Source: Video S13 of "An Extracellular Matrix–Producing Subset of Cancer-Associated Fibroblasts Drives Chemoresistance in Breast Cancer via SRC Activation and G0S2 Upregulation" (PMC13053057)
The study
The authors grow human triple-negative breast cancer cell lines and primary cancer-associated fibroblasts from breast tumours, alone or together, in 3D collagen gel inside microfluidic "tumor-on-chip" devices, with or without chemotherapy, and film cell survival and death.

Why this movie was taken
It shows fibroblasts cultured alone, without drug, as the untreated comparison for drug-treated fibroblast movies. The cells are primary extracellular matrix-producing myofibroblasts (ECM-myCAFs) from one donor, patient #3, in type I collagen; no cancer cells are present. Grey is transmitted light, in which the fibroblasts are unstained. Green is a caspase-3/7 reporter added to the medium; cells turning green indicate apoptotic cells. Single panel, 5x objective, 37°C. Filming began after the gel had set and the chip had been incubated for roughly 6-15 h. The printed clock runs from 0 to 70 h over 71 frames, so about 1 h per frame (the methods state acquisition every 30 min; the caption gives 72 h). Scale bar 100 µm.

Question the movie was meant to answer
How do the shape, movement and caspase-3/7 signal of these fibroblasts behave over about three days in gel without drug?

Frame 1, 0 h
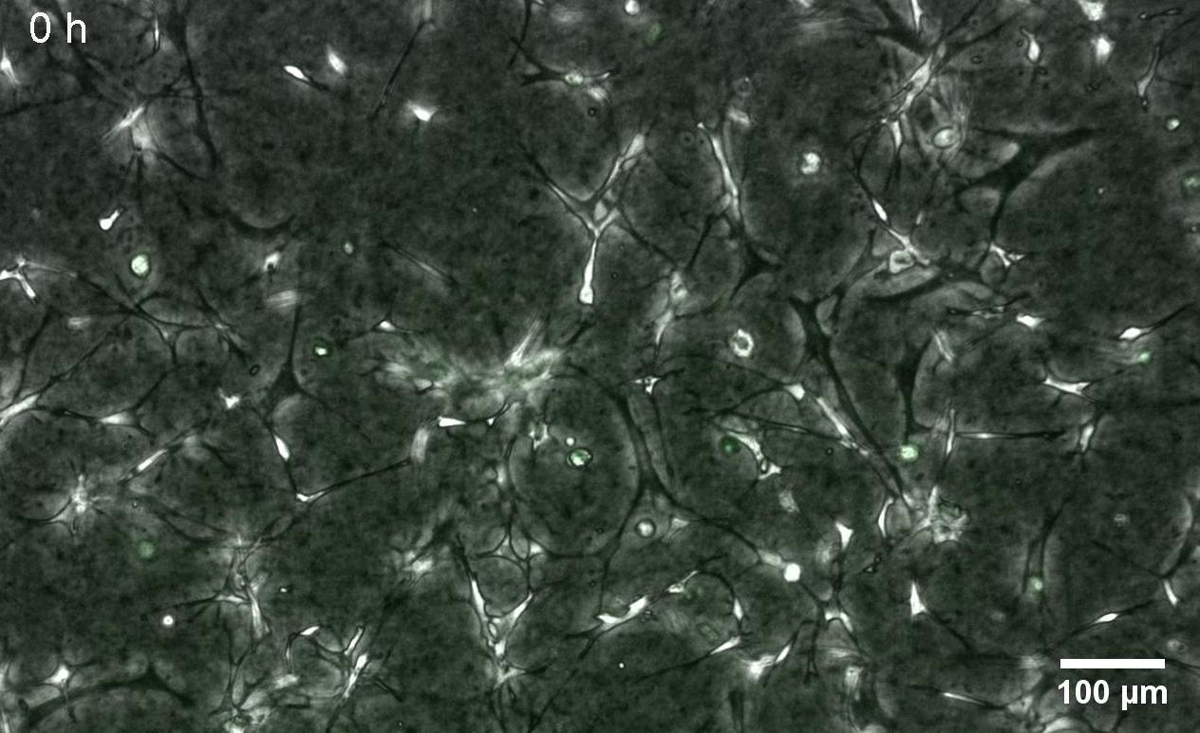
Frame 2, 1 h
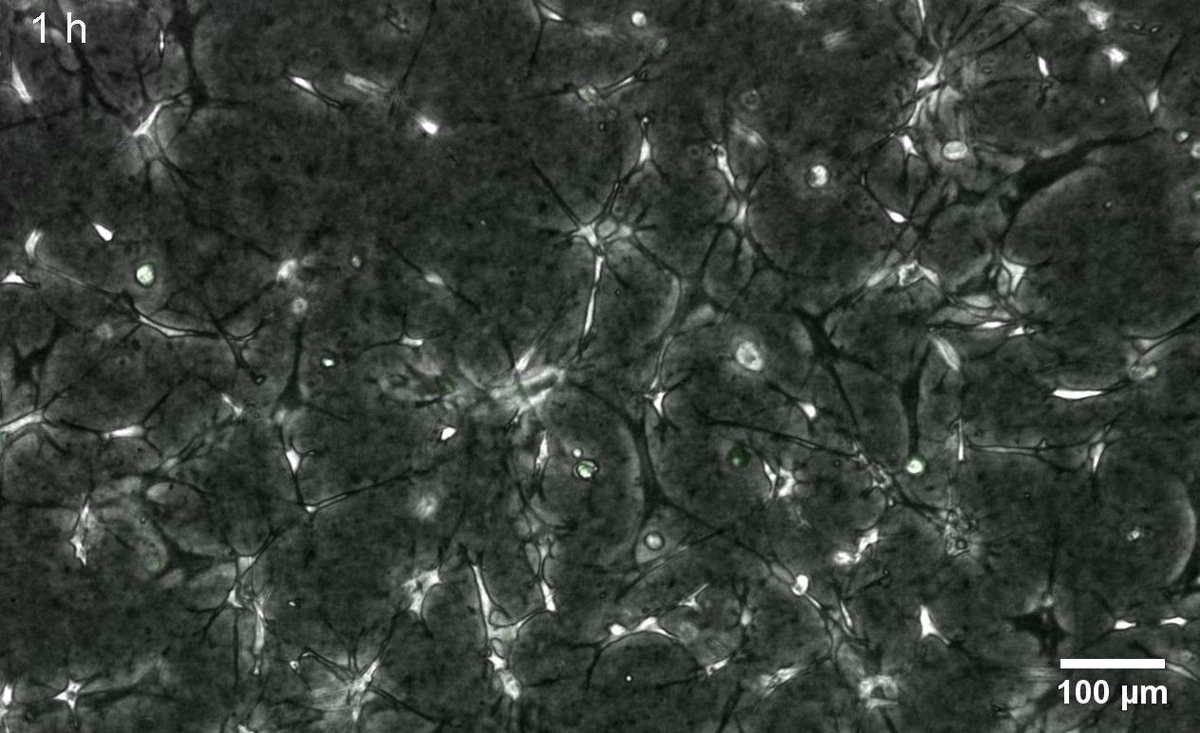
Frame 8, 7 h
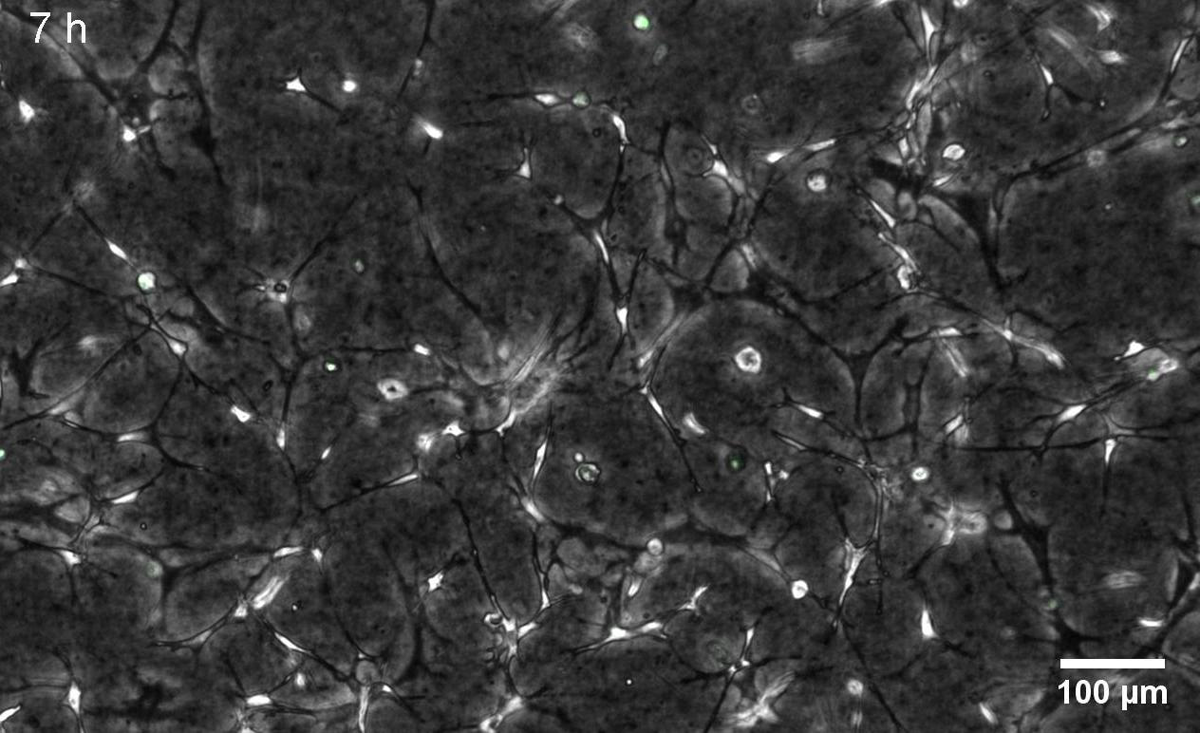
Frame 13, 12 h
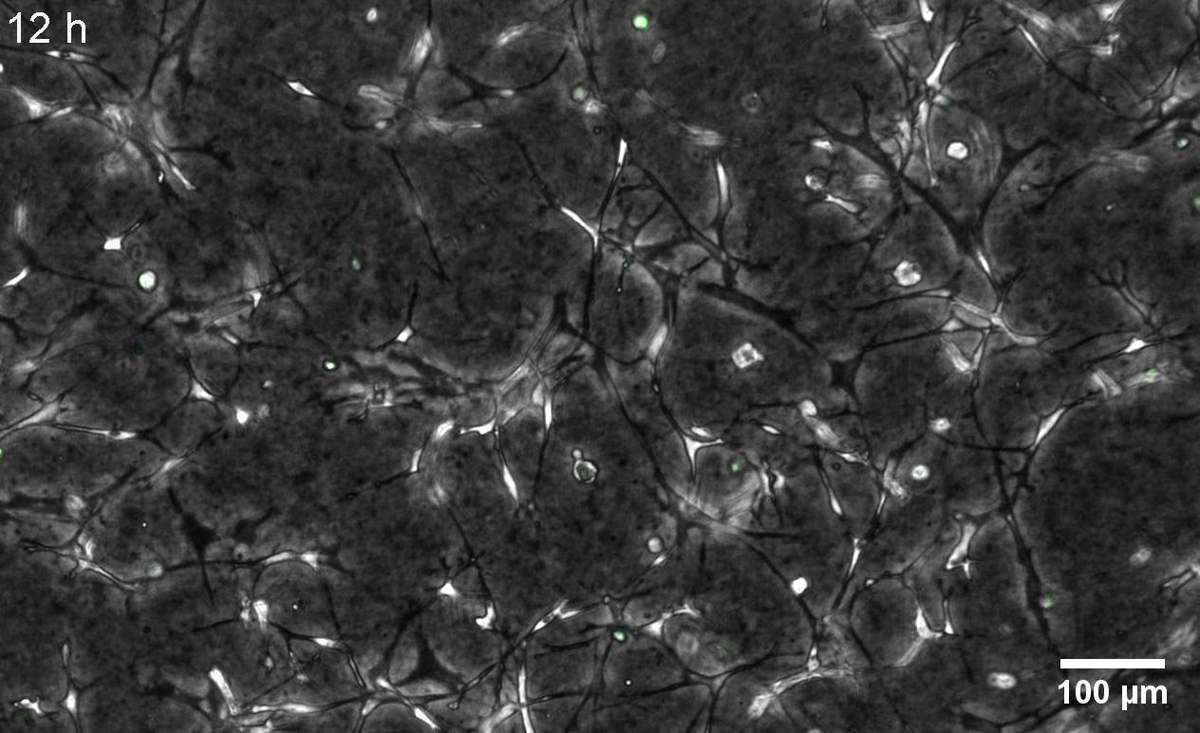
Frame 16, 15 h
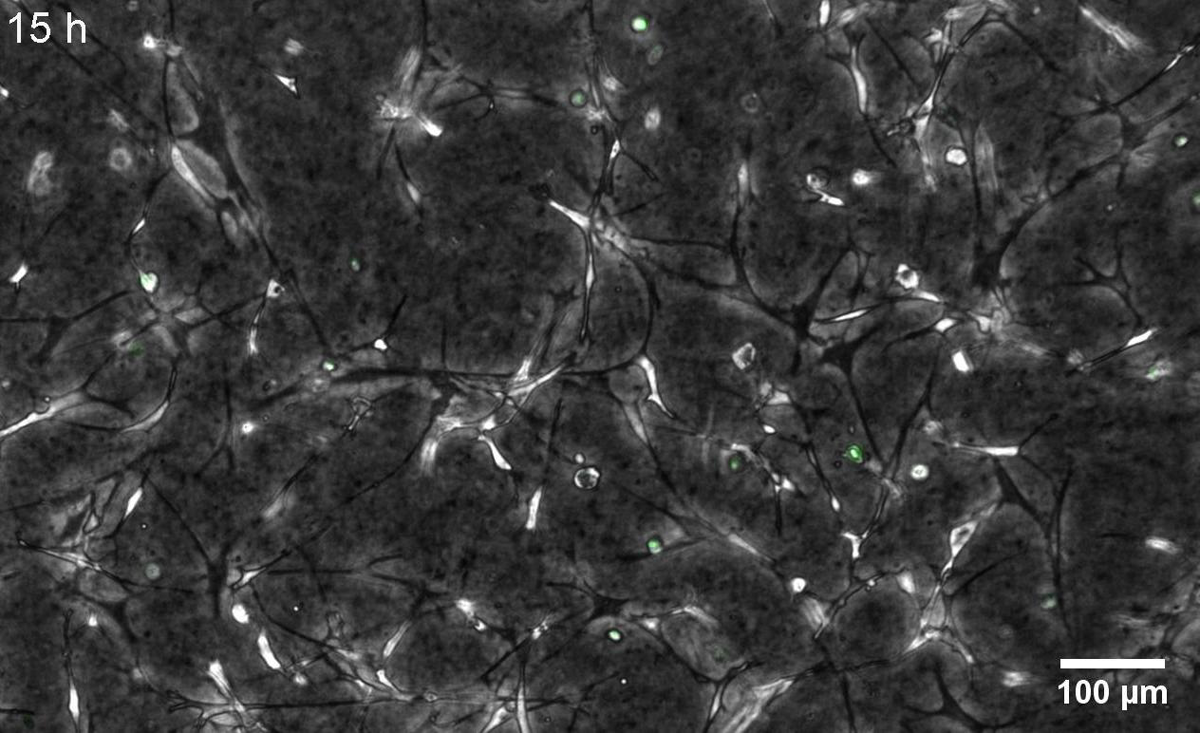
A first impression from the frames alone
A round body shows two caspase-reporter episodes about 40 h apart. Seen: the body is reporter-positive at 0 h, near background by about 5 h, a clear ring, then a faceted or refractile sphere for about 40 h. It becomes granular with weak signal at 47-48 h and is strongly positive from 57 h. It barely moves and keeps its satellite. Inference: one reading is a corpse whose membrane finally lets in fresh reporter. A second is a rounded cell that survived an early sublethal caspase episode and died later, as in reported recovery from apoptosis (anastasis). The long negative interval and the texture change just before the second signal make both readings worth testing. The raised diffuse background at 0 h makes the first episode less certain.

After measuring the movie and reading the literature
Two green glows, not proof of two deaths
One rounded body glows green at the start, goes dark for about 40 hours and glows again, but 8 of 13 bodies green at the start of this film fade within six hours, so the first glow is not good evidence that the cell nearly died and recovered.

What the first reader saw is real, in one body. A round body near the field centre, followed through all 71 frames, is green for five frames, falls to a compression-level remnant at frame 6, is at or near zero for much of the next 40 h, turns faintly green by frame 48 and steps up at frame 58 before decaying to a plateau. Saturation does not hide the dark interval, and other bodies stay green through it.

The tests that would decide between death and recovery, a membrane dye, a caspase-history reporter and a reporter-free control, are absent. What can be tested is whether the first signal is peculiar to this body. It is not: 8 of 13 spots green at the first frame of this film fall below half by frame 6 and disappear, as do 26 of 32 in the doxorubicin film of the same donor and 10 of 12 in the paclitaxel film. Empty gel fades as well. Several faded S14 objects look like spread living fibroblasts, and one spindle-shaped S15 cell is green, then dark, then dies bright green. Early green in these fibroblast films is therefore unreliable as a sign of committed death. The cancer-cell-only film S1 shows no such fade, so the cause is unknown.

The shared fade does not fully explain this body. It stays nearly flat for four frames while the gel falls to zero, and spots in S14 and S16 fade faster. It is far above living cells in the same frame. A genuine signal from an already dying cell could have faded instead: 5 of 17 ordinary death pulses in this film fall below detection within 12 h. I therefore hold the start-up reading at about 55% and the old-corpse reading at about 35%.

The second signal is ordinary in size and form among 17 other pulses. Whether it is primary death of a long-rounded cell or breakdown of a corpse is untested. A fibroblast process crosses the body at frames 42-50, when its appearance changes, but earlier contact at frames 19-24 had no effect, so contact is not shown to be a trigger.

Anastasis requires recovery, which published work defines by regained shape or survival. This body never respreads. The source paper counts deaths per 10 h and shows only stills and rates for this experiment. The result is a caution about scoring opening frames, not a new behaviour.

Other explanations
(1) Body already dying or dead at 0 h, with a true signal that faded, then late breakdown or renewed reporter exposure (about 35%). FOR: the slow early time course above; 5 of 17 ordinary S13 pulses fall below detection within 12 h of their peak, so real death signals can vanish (fixed windows); round, ringed and immobile from the start; two S14 bodies fade and relight; S13 bodies (723,649) and (1051,601) dip and slowly brighten. AGAINST: sharp f57-58 step; none of the other 7 early-faded S13 spots is shown to relight strongly, although one, (712,630), rises in a window of 18 px. Permeability untested.
(2) Anastasis, then later death (about 4%). FOR: early excess is body-specific. AGAINST: never respreads; no survival evidence; 8 of 13 spots fade together.
(3) Disturbance or engulfment by the crossing fibroblast at f42-50 (about 4%). FOR: abrupt change in appearance, then faint green. AGAINST: contact at f19-24 did nothing; n = 1; main step is about 8 h later.
(4) Focus, clipping or mistaken identity (about 2%). AGAINST: continuous montage, stable focus measure at f57-59, little saturation.

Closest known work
Nearest opened: PMC9942801 (passages), hourly caspase reporter imaging of single HeLa cells that survive or die after direct caspase-3 activation. Same: one-cell caspase time courses. Differs: controlled stimulus, engineered reporter and survival criteria; none here.
PMC5655817 (passages): anastasis, with recovered morphology, including NIH 3T3 fibroblasts surviving caspase activation. Differs: no recovery of shape here.
PMC8034728 (passages): same chip, CellEvent reagent and microscope, with background-subtracted green traces for cancer cells; no fade-and-relight found in passages read.
PMC5216131, PMC8720079 (abstracts only): secondary necrosis of apoptotic cells, relevant to the corpse rival. PMC4683324 (abstract only): single-cell caspase-3/7 time course.
Left as new: only a caution that early green in these fibroblast films often fades; a check found no paper on it.

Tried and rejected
Saturation, mistaken identity, global focus jump: not supported. Relight counts in 18 px windows, 3/8 S13, 5/26 S14, 13/93 S15, 3/8 S16, against random positions 15%, 17%, 39%, 4.5%: S13 and S16 exceed control, S14 and S15 do not; hits include new deaths and passing objects, so no rate is claimed. The S15 f1 count (93 of 114 faded) includes empty-gel noise and is not used as evidence. The S16 f1 denominators differ (8/12 in a check) because of background correction and window; likewise S14 35 versus 32 by edge margin. Two-episode list in a check contains different objects at one place. Rim radius too unstable for swelling. Shared-fade kinetics test: partly against my reading.

